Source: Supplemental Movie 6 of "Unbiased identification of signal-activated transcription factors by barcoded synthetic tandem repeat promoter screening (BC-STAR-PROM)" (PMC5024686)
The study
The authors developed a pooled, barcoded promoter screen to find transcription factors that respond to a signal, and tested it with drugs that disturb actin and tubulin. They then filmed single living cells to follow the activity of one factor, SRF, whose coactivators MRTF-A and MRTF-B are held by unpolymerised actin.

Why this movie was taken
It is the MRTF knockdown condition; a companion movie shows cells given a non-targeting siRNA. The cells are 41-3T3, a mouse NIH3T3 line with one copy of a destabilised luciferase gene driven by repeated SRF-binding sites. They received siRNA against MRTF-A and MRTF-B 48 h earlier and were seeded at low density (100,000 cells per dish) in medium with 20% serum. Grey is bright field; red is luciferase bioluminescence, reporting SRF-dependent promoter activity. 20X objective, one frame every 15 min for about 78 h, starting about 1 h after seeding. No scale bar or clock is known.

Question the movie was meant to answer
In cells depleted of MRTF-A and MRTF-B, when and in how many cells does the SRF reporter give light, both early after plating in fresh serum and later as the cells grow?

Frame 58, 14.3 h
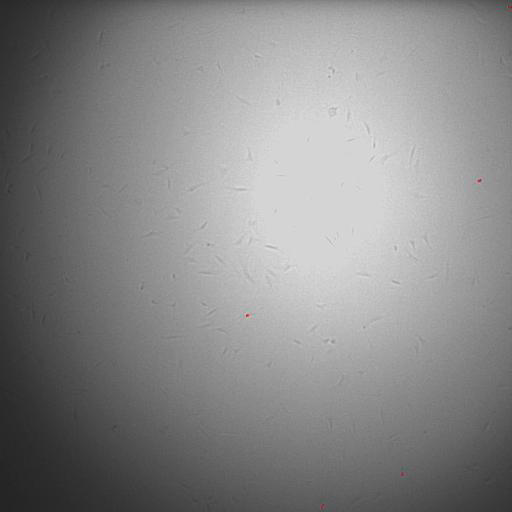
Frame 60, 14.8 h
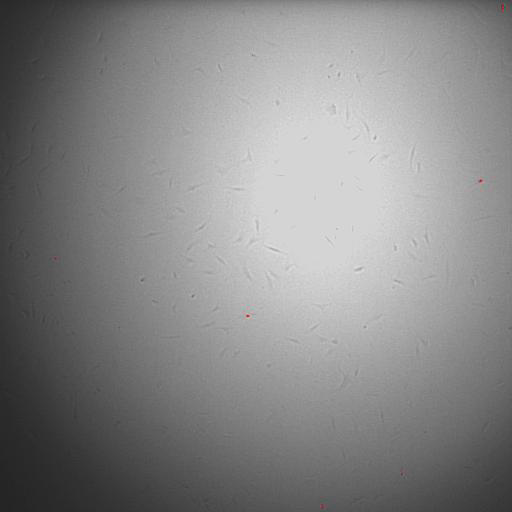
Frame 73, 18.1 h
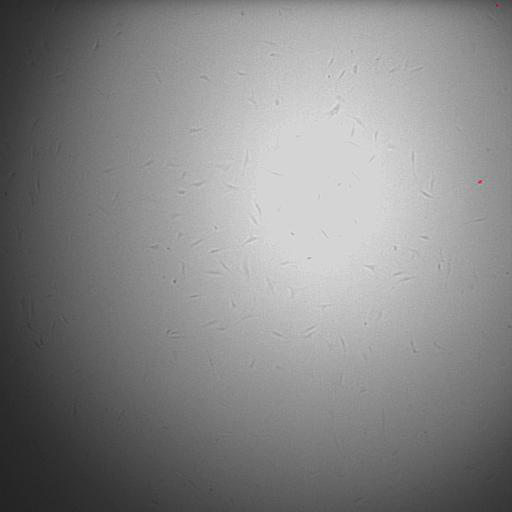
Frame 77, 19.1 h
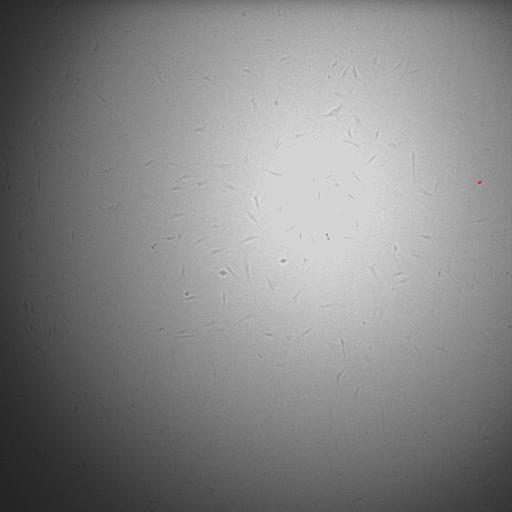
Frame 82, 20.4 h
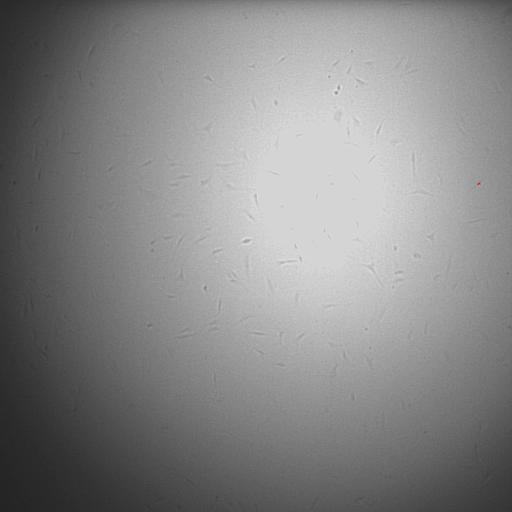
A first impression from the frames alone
The two late SRF-active neighbourhoods lie where the two longest-lived early responders sat. The brightest early responder, left of centre, goes dark at about 14.3 h. The right-edge responder is lit to about 22 h and again at 26 to 34 h. The late dividing groups (49 to 76 h and 54 to 75 h) appear within roughly a twentieth of the field width of those two last positions, judged by eye on the contact sheets. Very faint signals left of the centre at 24.4 and 44.5 h fall near the same place during the gap. One reading is that a few founder cells keep MRTF, or escape the siRNA, and pass SRF competence through divisions while appearing silent in between. The late light would then be a property of families rather than random re-firing. Lineage is not traced, cells migrate, and two coincidences chosen after the fact are weak statistics.

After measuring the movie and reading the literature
One of two late SRF families seems inherited
After MRTF knockdown, one long-lit cell near the right edge divided and both daughters gave weak light again, but the late glowing family left of centre came from a neighbour that had been dark, not from the bright early cell that used to sit there (1 of 2 traced founders fits the idea, for one division).

The reader noticed that after MRTF knockdown the late SRF light appears near where two long-lived early responders had been. The places match, mostly to 15-35 pixels of a 512-pixel field. Across the field, though, late sites are no closer to early responders than ordinary cells once each neighbourhood is counted once (55 against 55 pixels, p=0.47); the apparent closeness before that (p=0.027) came from counting one neighbourhood repeatedly. So descent had to be traced. Of two founders traced, one fits and one does not.

On the left, the bright early cell fades at frame 58, spreads, and remains visible as its own cell until about frame 180 without a division being seen. Over the same frames a different cell, out of a trio of touching cells at frames 80-84, moves up past it, lights at frame 171, glows while rounded for division at 206-211 and gives a lit pair. Both possible parents were dark from frame 1 to 75 apart from halo of the founder. That is the outcome the reader said would refute the idea. The faint 24.4 h and 44.5 h signals belong to different cells.

On the right, the founder is lit for about 20 h, goes silent, is lit again for about 7 h, and divides at frames 137-138. Both daughters then give weak light, the lower one with colour in a single frame, and light returns at their expected places around frames 177-184. Colour that strong occurs in 0.14% of windows on other cells; 3 of 144 rounding events had light nearby soon after, all inside the lit left family. The link to the brighter cells at frames 217-273 is not shown.

Compression strips colour from dim light, so red alone undercounts weak emission. Control movies cannot test position, being full of light, and their sister pairs were not measured.

The source paper and its Figures 4 and S7 give pooled counts and single-cycle traces, not families. Inherited activity from mother to daughters is already known with short-lived luciferase in embryonic stem cells (PMC6418128). What is left is one family over one division. Escape from knockdown, ordinary memory and cell-cycle bouts all remain possible causes, since MRTF was never measured in these cells. A nuclear label and end-point MRTF staining would decide.

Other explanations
A. Random re-firing in cells that happen to be near. For: left family from dark ancestors; no excess closeness (p=0.47). Against: right founder and both daughters relight. Left 85%, right 30%.
B. Cell-cycle-linked SRF bouts of the source paper (peak 5-7 h after cytokinesis; Fig 4C, S7F). For: late light surrounds divisions; ordinary explanation for daughters lighting together. Against as whole account: right daughters relight 0.75-1.5 h after f138, and only 3 of 144 rounding events have light nearby, all in one family. Partly true 45%.
C. siRNA dilution freeing any lineage late. For: dark-ancestor left family. Against: lit cell-frames 273 in f1-64 but 236 in the much longer f65-310. 25%, not exclusive.
D. Carried-over luciferase in the right daughters. For: weak signal; the founder was lit to f135. Against: no light resolved f136-140. Compression can hide dim light. 30%.
E. Compact post-mitotic bodies mistaken for light. For: dark dots alone are ambiguous. Against: red 11-16 at f143-144, background 0.14%. 10%.
F. Hot pixels or compression ghosts. Ghosts exist beside bright cells, but the spots move with cells. Under 3%.
G. Local niche. For: two neighbourhoods. Against: 15 of 20 early tracks have no late start within 40 px. 10%.

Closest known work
PMC6418128 (Phillips 2019; passages read) is nearest: short-lived luciferase in mouse ES lineages, sister activity strongly correlated, mean activity passed mother to daughter, families differ. Same: reporter activity inherited in families, seen by luminescence. Differs: ES cells, gene traps/pGK, about 50 sister pairs per line, no SRF, no knockdown. Left as new: one possible MRTF-depleted SRF family.
PMC5024686 (source, opened): SRF bouts after cytokinesis, MRTF dependence; no lineage.
Listings only, not opened: PMC4018493 (serum response mostly MRTF-controlled, population level), PMC12813672 (MRTF-SRF and proliferation), PMC10929117 (transcriptional memory lost in differentiation).
Searches 22-25, 28, 29 found no SRF/MRTF family-memory study.

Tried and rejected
Red-threshold linking joined different cells by position and broke at chroma dropouts, so lineages were read by eye from flattened bright-field crops (not blinded, no second reader). First distance test (p=0.027) rejected as not independent. Movies 5 and 3 too full of light for the distance test. The f185-211 link on the right is unreadable. Which of three touching cells at f80-84 founded the left family is unresolved, but every candidate parent was dark. The automatic mitosis finder missed the right founder's faint division, so its 3 of 144 is only a background rate.

